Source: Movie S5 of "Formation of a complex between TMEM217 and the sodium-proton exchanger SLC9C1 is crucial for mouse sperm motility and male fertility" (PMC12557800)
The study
The authors work on TMEM217, a transmembrane protein expressed mainly in testis, which they tagged and knocked out in mice. They examine its relation to the sperm-specific sodium-proton exchanger SLC9C1 and to cAMP signalling, and test sperm in vitro.

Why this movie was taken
It belongs to a set comparing wild-type sperm, Tmem217 knockout sperm, and knockout sperm given drugs, each at 10 and 120 min. Here mature mouse sperm from the cauda epididymis of Tmem217 knockout males were incubated for 10 min in capacitation medium with dbcAMP (a cell-permeable cAMP analog) and IBMX (a phosphodiesterase inhibitor). Single greyscale panel, sperm bright on a dark background; no fluorescent marker is mentioned and the optics are not stated in the text provided. Recorded at 50 frames per second (20 ms per frame) and played at 20 frames per second (1/2.5 speed); 425 frames, so about 8.5 s of real time if no frames were dropped. No clock or scale bar is visible in the frames supplied.

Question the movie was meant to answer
What are the shape and movement of Tmem217 knockout sperm after 10 min with dbcAMP and IBMX?

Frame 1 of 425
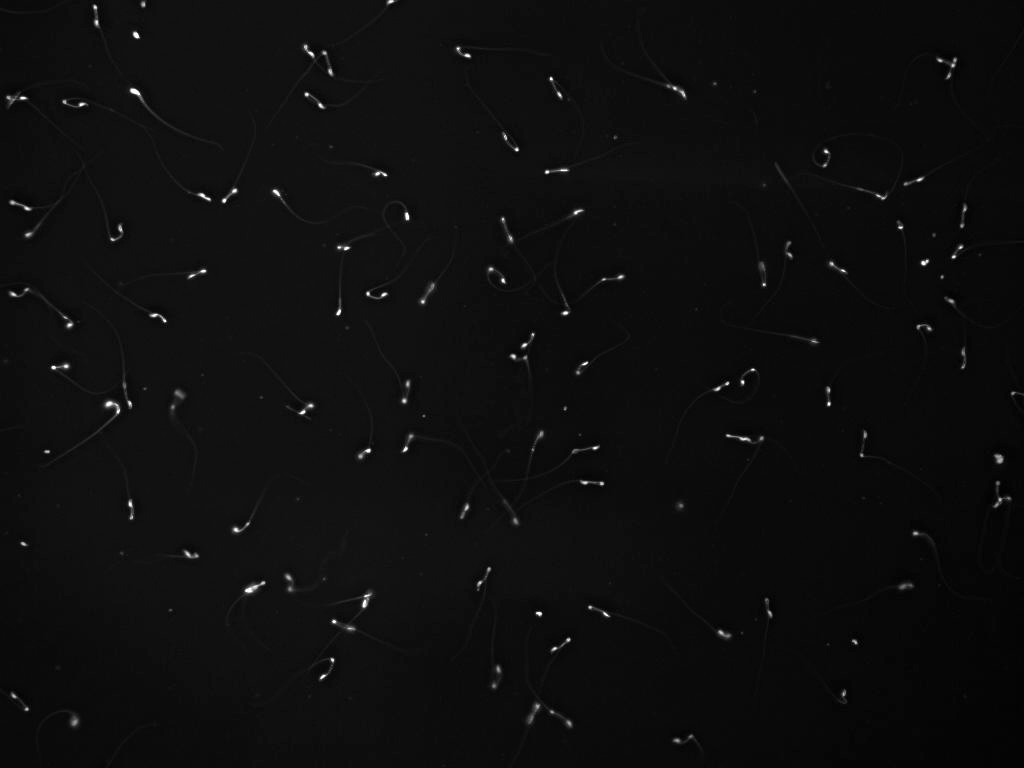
These are mature mouse sperm, each with a DNA-packed head, a mitochondria-rich midpiece and a long principal piece. Dynein motors slide axonemal microtubules to bend the tail. In normal sperm, bicarbonate activates soluble adenylyl cyclase (sAC), and the resulting cAMP activates PKA, which speeds beating and supports capacitation. SLC9C1 exports protons from the flagellum, and its loss in other mouse studies lowers sAC and cAMP and cripples motility.

These males lack TMEM217, which the study examines in relation to that exchanger. dbcAMP enters the cell as a cAMP substitute, while IBMX slows cAMP breakdown, so the drugs test whether the motor machinery still responds when the upstream step is bypassed.

Ten minutes into treatment, the cells are intact and mostly separate, but many are abnormally shaped. Their front ends fold back in a hook or hairpin, with a short bright segment meeting the fainter tail at a sharp angle; a few curl into loops, while others have gently curved tails. The kink probably lies in the midpiece or at its junction with the principal piece. Sharp angulation can be a fixed defect, whereas a beating tail bends only transiently. One frame cannot separate these or show motility; later frames will reveal whether the bends persist and the tails beat.

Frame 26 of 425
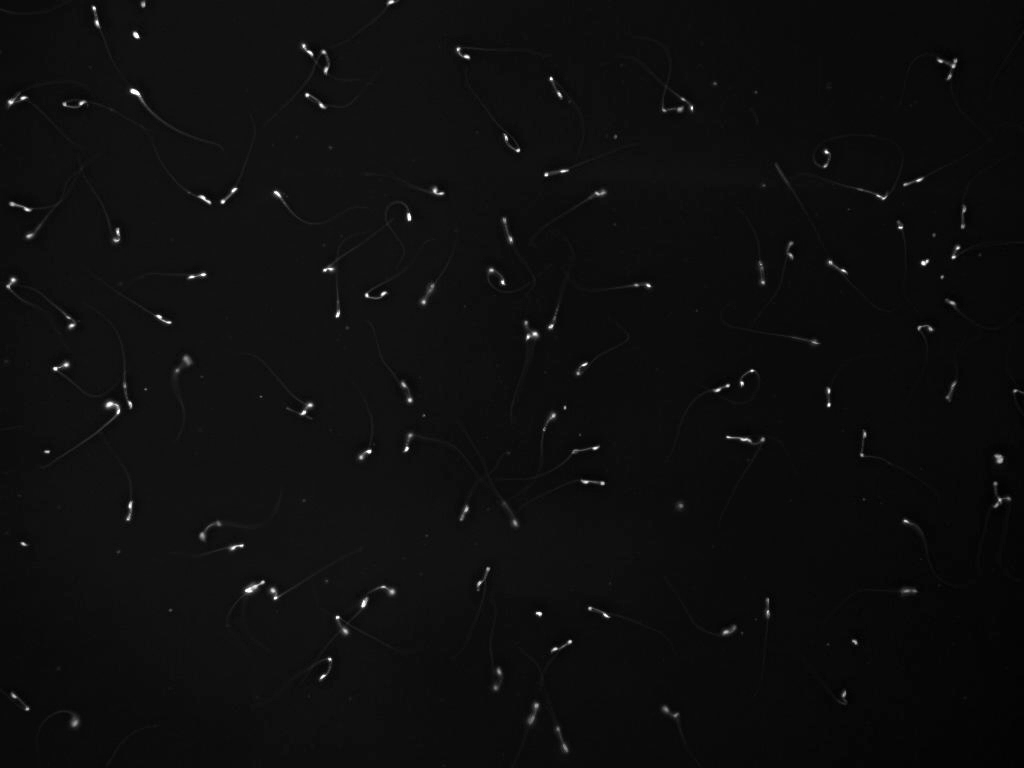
A minority of these knockout sperm have working flagellar motors: about 15 of some 90 cells travel clearly during this half second, a handful more flex in place, and the rest barely beat, if at all. Some cells bend first one way and then the other within a few tens of milliseconds, which needs dynein to pull alternately on opposite sides of an axoneme supplied with ATP, so TMEM217 loss has not disabled the motor in every cell at this point in drug treatment. The two fastest cover roughly 40–50% of their length with a compact, folded front leading. That front shows its hook on one side, then edge-on, then on the other side, about six or seven times per second and without opening out, which fits a fixed fold on a rolling cell better than a fold that opens and closes. Whether dbcAMP and IBMX restored this motility requires the untreated knockout for comparison.

Most other cells keep the same hairpin, kink or loop, and their tails hardly change. Those bends are therefore not phases of a beat, which favours a fixed angulation, although half a second is short. Sticking to the glass could hold heads in place, but it would not by itself still a free tail.

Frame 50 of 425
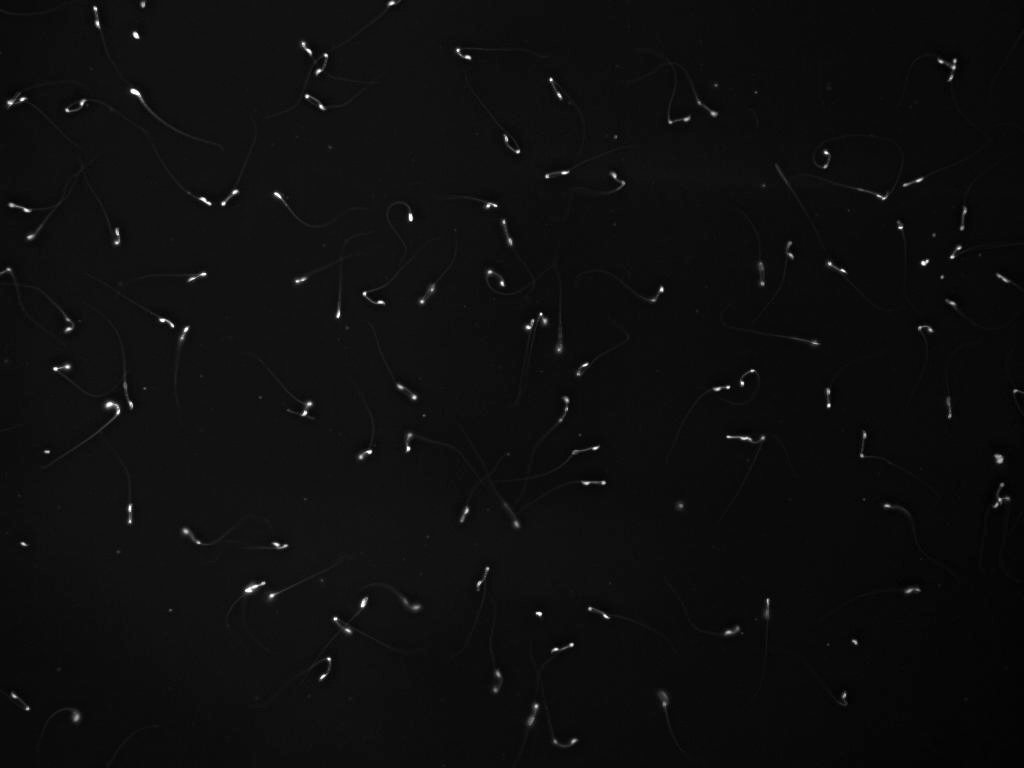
The active knockout sperm are sustaining repeated beats rather than giving single twitches, so their axonemes still have ATP and dynein activity that switches sides. In several cells the front part of the tail hooks to one side, straightens and hooks again within this half second, roughly two to three cycles per second, while the fastest swimmers change the side of their bend six or seven times per second.

Progress is uneven: the fastest cells advance by about 40–50% of their length with a folded front leading, while several others flex deeply with little net travel. Attachment to the glass could hold some of these back.

One cell with its head segment folded back beside the tail seems to swing that segment round into line. The bend at the end of the midpiece stays in front throughout, so the fold is probably turning edge-on as the cell rolls, rather than opening like a hinge. Most neighbours keep their kinks, loops and tail curves, now for about a second in all, which strengthens the case for fixed bends in cells with little motor output. Whether the bends reflect the knockout or the drugs cannot be told here.

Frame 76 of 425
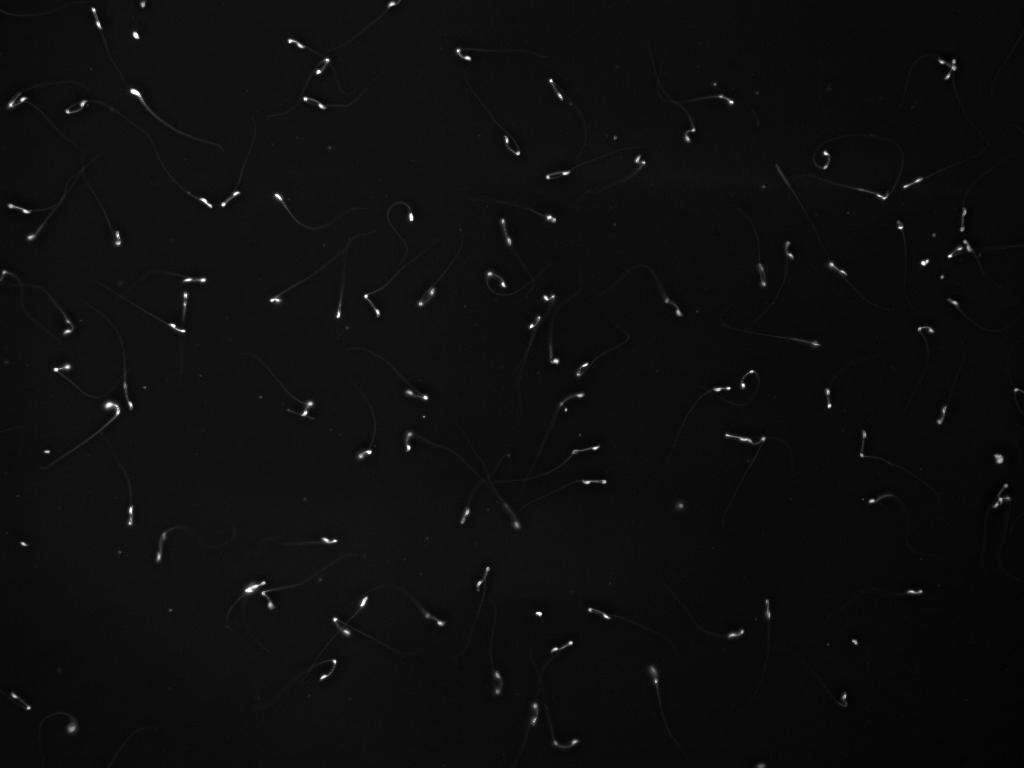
The active knockout sperm run their motors at very different rates, and at least one works in bursts. One fast cell carries its strongly curved front first on one side and then on the other about every 0.16 s, or six cycles per second, while another swings its front once and returns only by the end of the half second. A third, with its front folded back, stays still for about 0.2 s, then swings the head segment sideways, briefly out of focus, and returns close to its starting pose. Its motors were therefore capable of working while it looked inert, so stillness alone does not prove a dead cell; weak dynein activation, low ATP or intermittent adhesion could each cause such pauses.

A few cells travel by roughly a third to half a length, the fastest of them with the fold leading rather than the head. Most neighbours keep their kinks and loops, now for about 1.5 s, consistent with fixed bends.

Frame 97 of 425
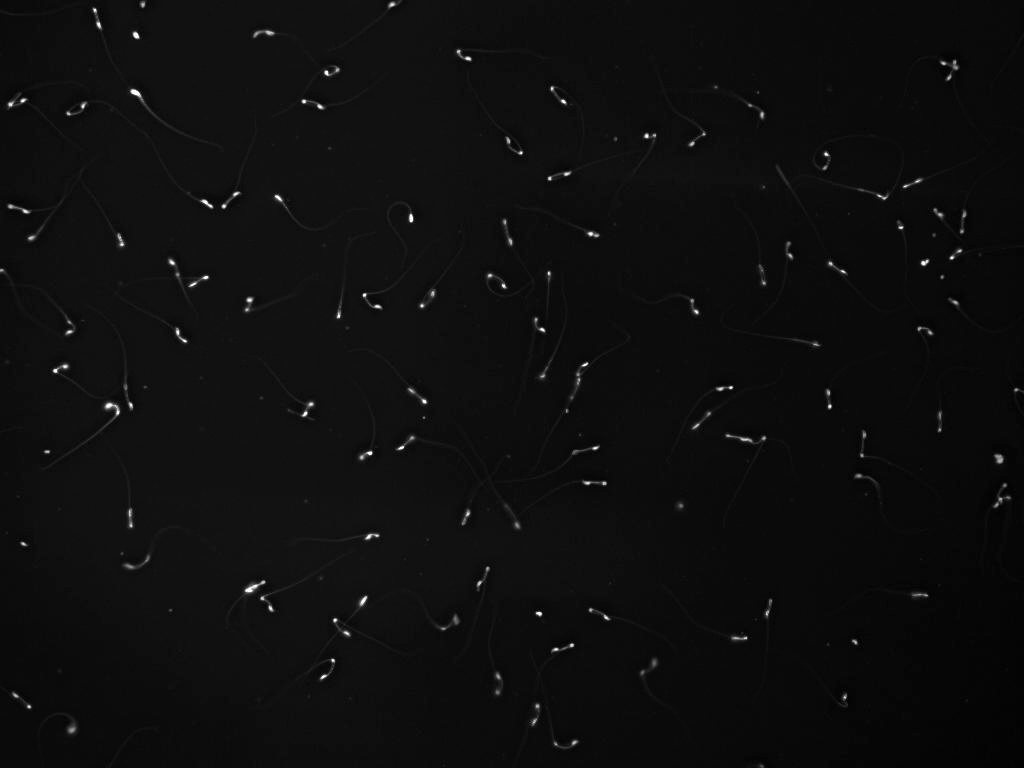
Some active knockout sperm reverse the bend in the front part of the tail, so dynein on opposing sides of the axoneme is probably switching on in turn. One cell bends its front one way, extends it, then curves it the opposite way, at about three to four cycles per second, and its front blurs out of focus at times, so the beat is probably partly out of plane.

A second cell shows a different motion. Its head segment lies folded back on one side of the tail for about 0.2 s, lines up with the tail, and reappears on the other side within roughly 0.14 s. The bend stays at the leading tip throughout and the head never swings ahead of it, so the cell is probably rolling with a fixed fold rather than straightening and refolding.

The two fastest cells advance by about 40% of their visible length with compact, folded fronts leading, so a fold held close to the tail does not prevent steady thrust. Most neighbours still hold their kinks and loops after about 1.9 s, so the split between active and inactive cells persists.

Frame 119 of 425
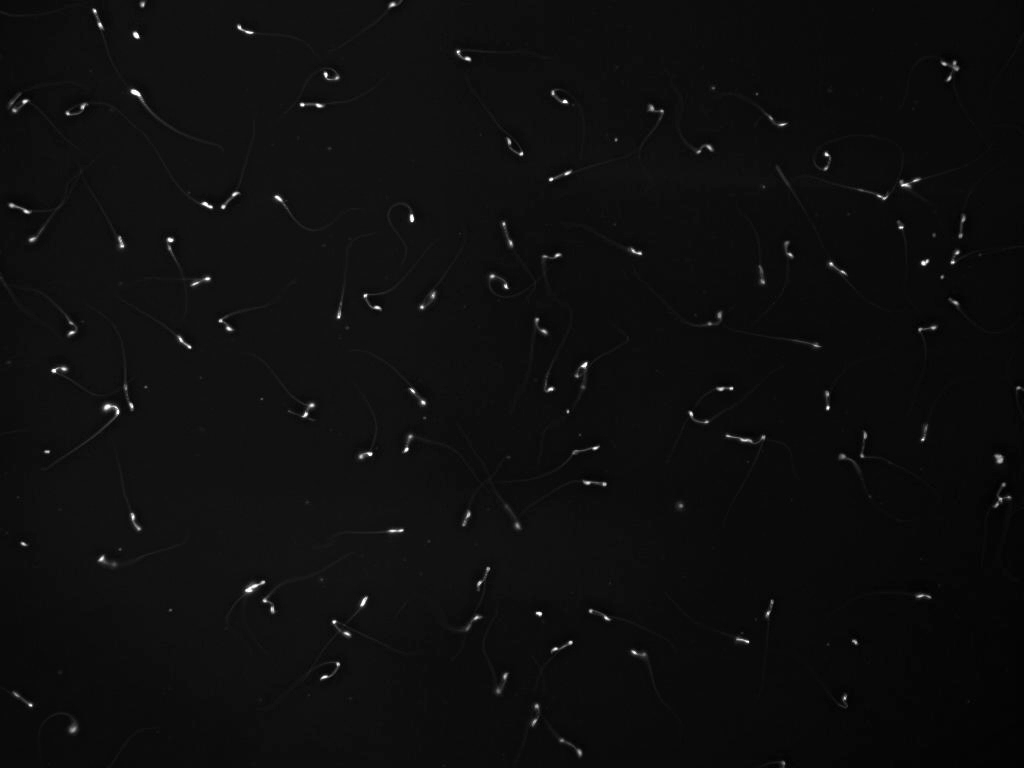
The active knockout sperm keep their motors cycling, and the fastest gains ground while deeply bent. It advances by about 40% of its visible length with its folded front leading, so the tail behind the fold was probably pushing, and deep folding need not stop progress.

Another cell hooks twice toward the same side, opening between hooks, then hooks twice toward the other, its front sometimes blurring. Repeated one-sided bending by a cell that rolls about its long axis would look like this, though alternating dynein activity with some beats missed could also explain it. A third cell seems to open a sharp hinge to nearly straight and then bend the opposite way within about 0.16 s, with some forward travel. Its bend remains the leading point while the head segment passes from one side of the tail to the other, so this is again probably a fixed fold rolling over, about once per second.

Most neighbours still hold their loops and kinks at about 2.4 s, so inactive cells continue to dominate.

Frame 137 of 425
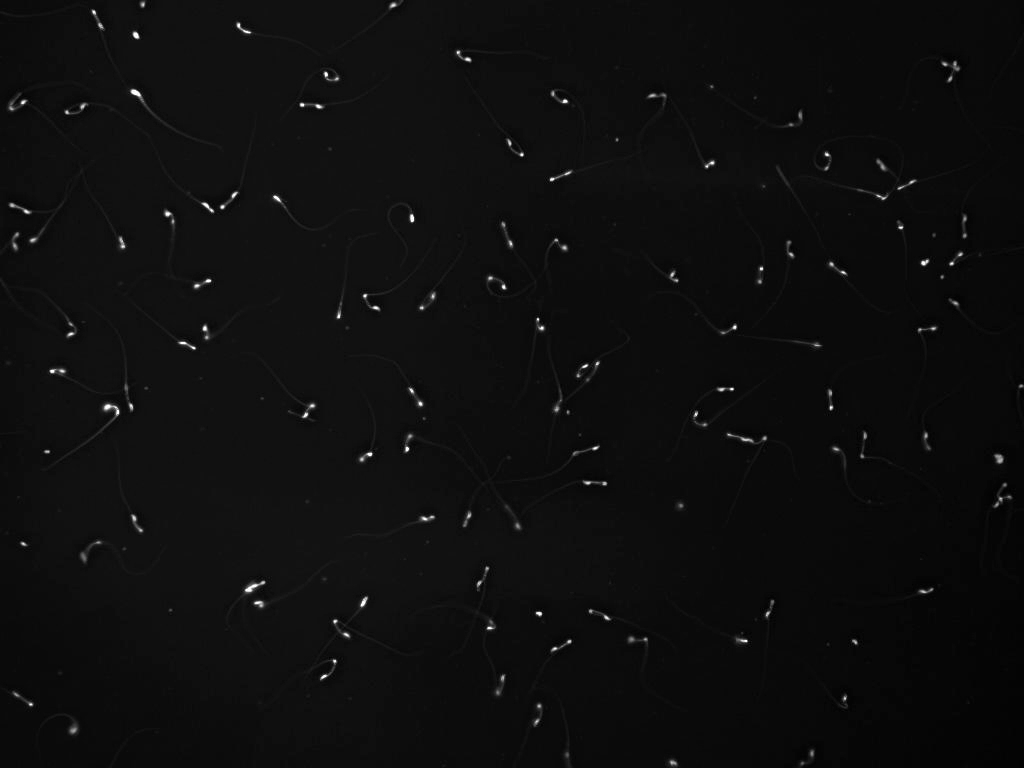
Some active knockout sperm are bending the principal piece as well as the front. By the end, one cell whose front extends carries two opposite curves along its tail, which fits a bend travelling back along the axoneme and would require dynein activity beyond the midpiece. A passive tail dragged by the swinging front could look similar.

Beating and progress remain loosely linked. The fastest cell repeats its hooked shape about every 0.16–0.18 s and advances by about 40% of its visible length, its compact fold leading and never opening out. A neighbour extends, folds back and extends again in roughly 0.24 s with little net travel. A third bends one way, reverses by about 0.12 s, then returns to the first side by 0.36 s, gaining little ground. Adhesion, rolling or differing tail thrust could explain this.

Most cells still hold their loops and kinks at about 2.7 s, so this treatment has not produced uniform motility.

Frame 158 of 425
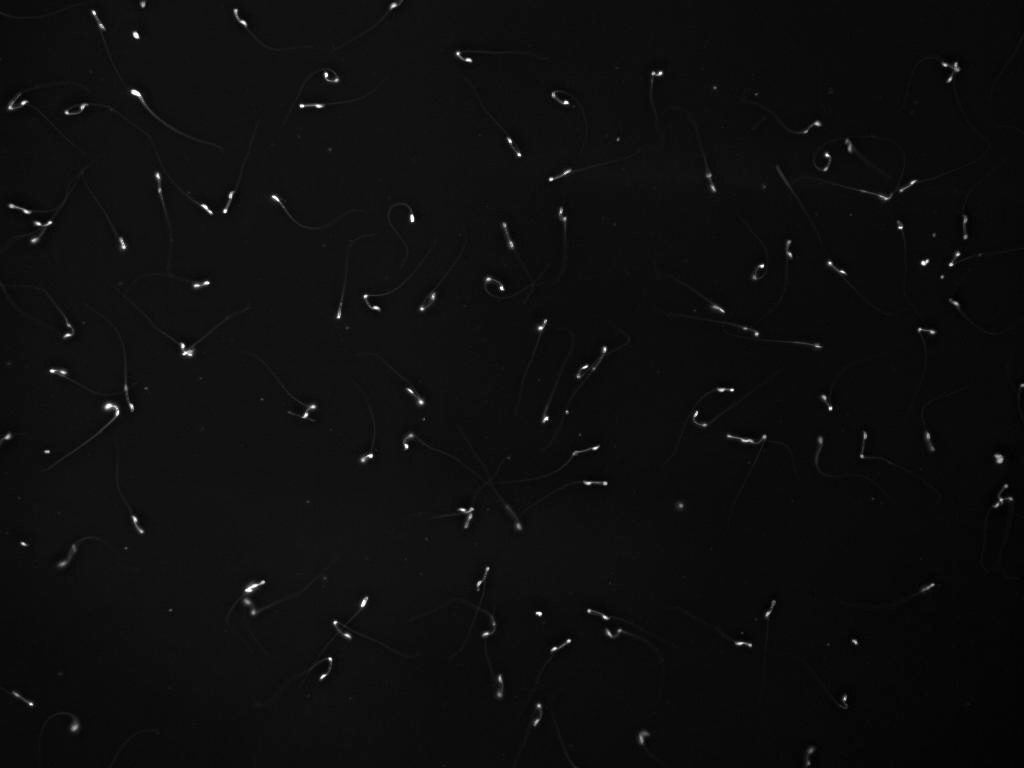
Some folded knockout sperm are probably rolling with the fold intact. One cell's front looks like a narrow rod at first and gradually becomes an open loop without travelling, while another's loop narrows to a rod. Rotation of a hairpin seen edge-on explains both without reshaping, although slow bending in place is possible. Some cells that look straight-fronted may therefore be folded.

Rolling also fits the fastest swimmers. One moves at about 0.9 cell lengths per second with the arch of its folded front leading; the folded limb appears on one side, then edge-on as a compact spot, then on the other, about three to four times per second, and never swings ahead of the arch. The tail behind the fold must supply this thrust. Other active cells do reshape: one hooks its front to one side, arches to the other and straightens within about 0.2 s, and another whips its front through a wide arc, partly out of focus, with little net travel.

Most neighbours still keep their bends at about 3.1 s, so motor output remains uneven.

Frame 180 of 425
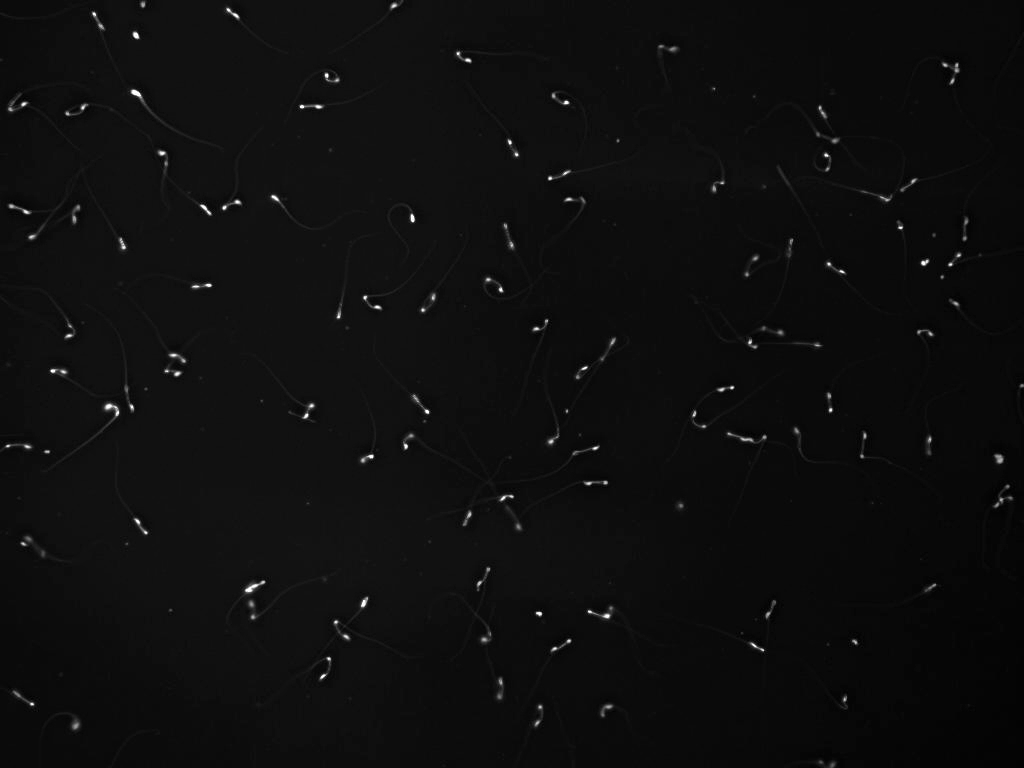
The active knockout sperm still bend their fronts to either side, and at least one apparently inactive cell may have switched on. That cell held a closed loop for about 0.36 s, then became a more open, blurred shape within 0.08 s. A burst of dynein activity could open the loop, although a quick roll that turned it edge-on could look similar. Some persistent loops may therefore be pauses, not fixed defects.

One cell hooks to one side, straightens by about 0.2 s, then hooks to the other with little net travel, while its tail changes curvature too. Another folds, extends and refolds on the opposite side while creeping forward. Dynein alternation or rolling could produce either sequence.

Two neighbours swim past each other near a straight, motionless sperm, which does not shift; the faster of them leads with its folded front. The still cell is probably stuck to the glass, though the swimmers may pass at another depth. Most other kinks and loops persist at about 3.6 s.

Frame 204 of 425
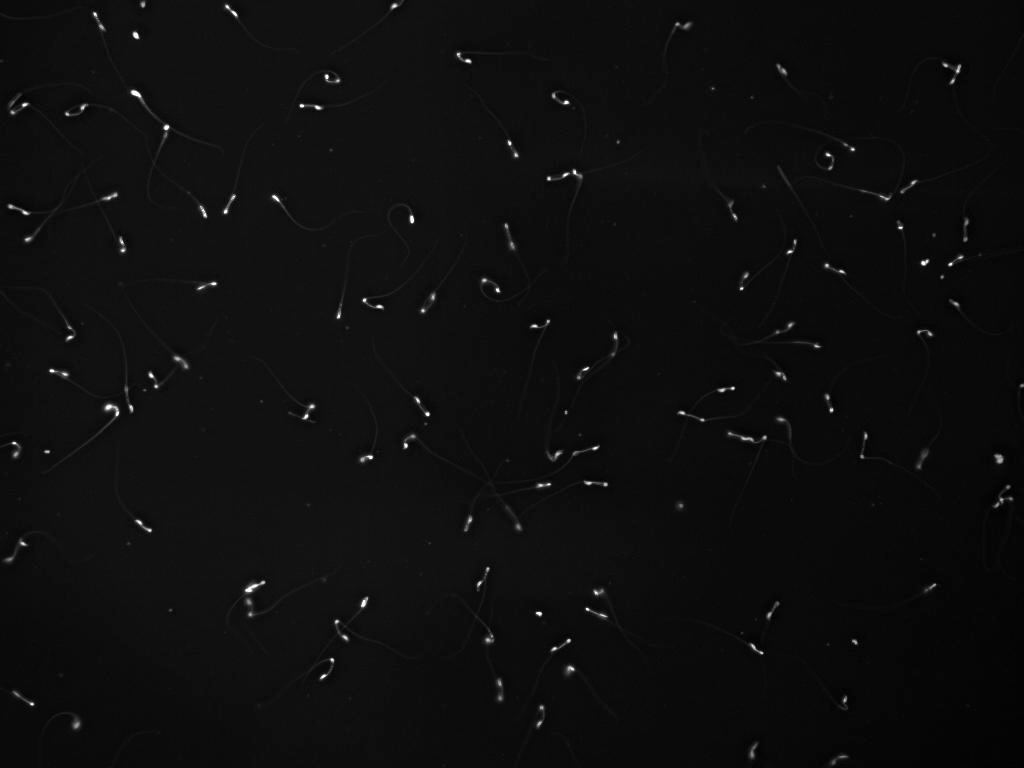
Some knockout sperm are converting a large, three-dimensional motion into steady travel. One advances by nearly half its visible length while its front alternates between a hook on one side, a compact bright spot and a hook on the other. Its fold leads throughout, so a fixed hairpin turning as the cell rolls fits best. Another leaves an overlapping neighbour and covers nearly as much ground in about 0.48 s, so its tail is producing sustained thrust.

A third advances by about a third while its folded front seems to open by about 0.3 s and then stays extended, so some folds may be reversible in a swimmer too, unless the fold has turned edge-on. By contrast, one cell hooks to one side, straightens, then hooks to the other with little net travel.

Most neighbours remain kinked or looped at about 4.1 s. They share the same drug bath as the swimmers, so the difference probably lies within each cell, in drug entry, PKA response, ATP supply or tail structure, or in adhesion to the glass.

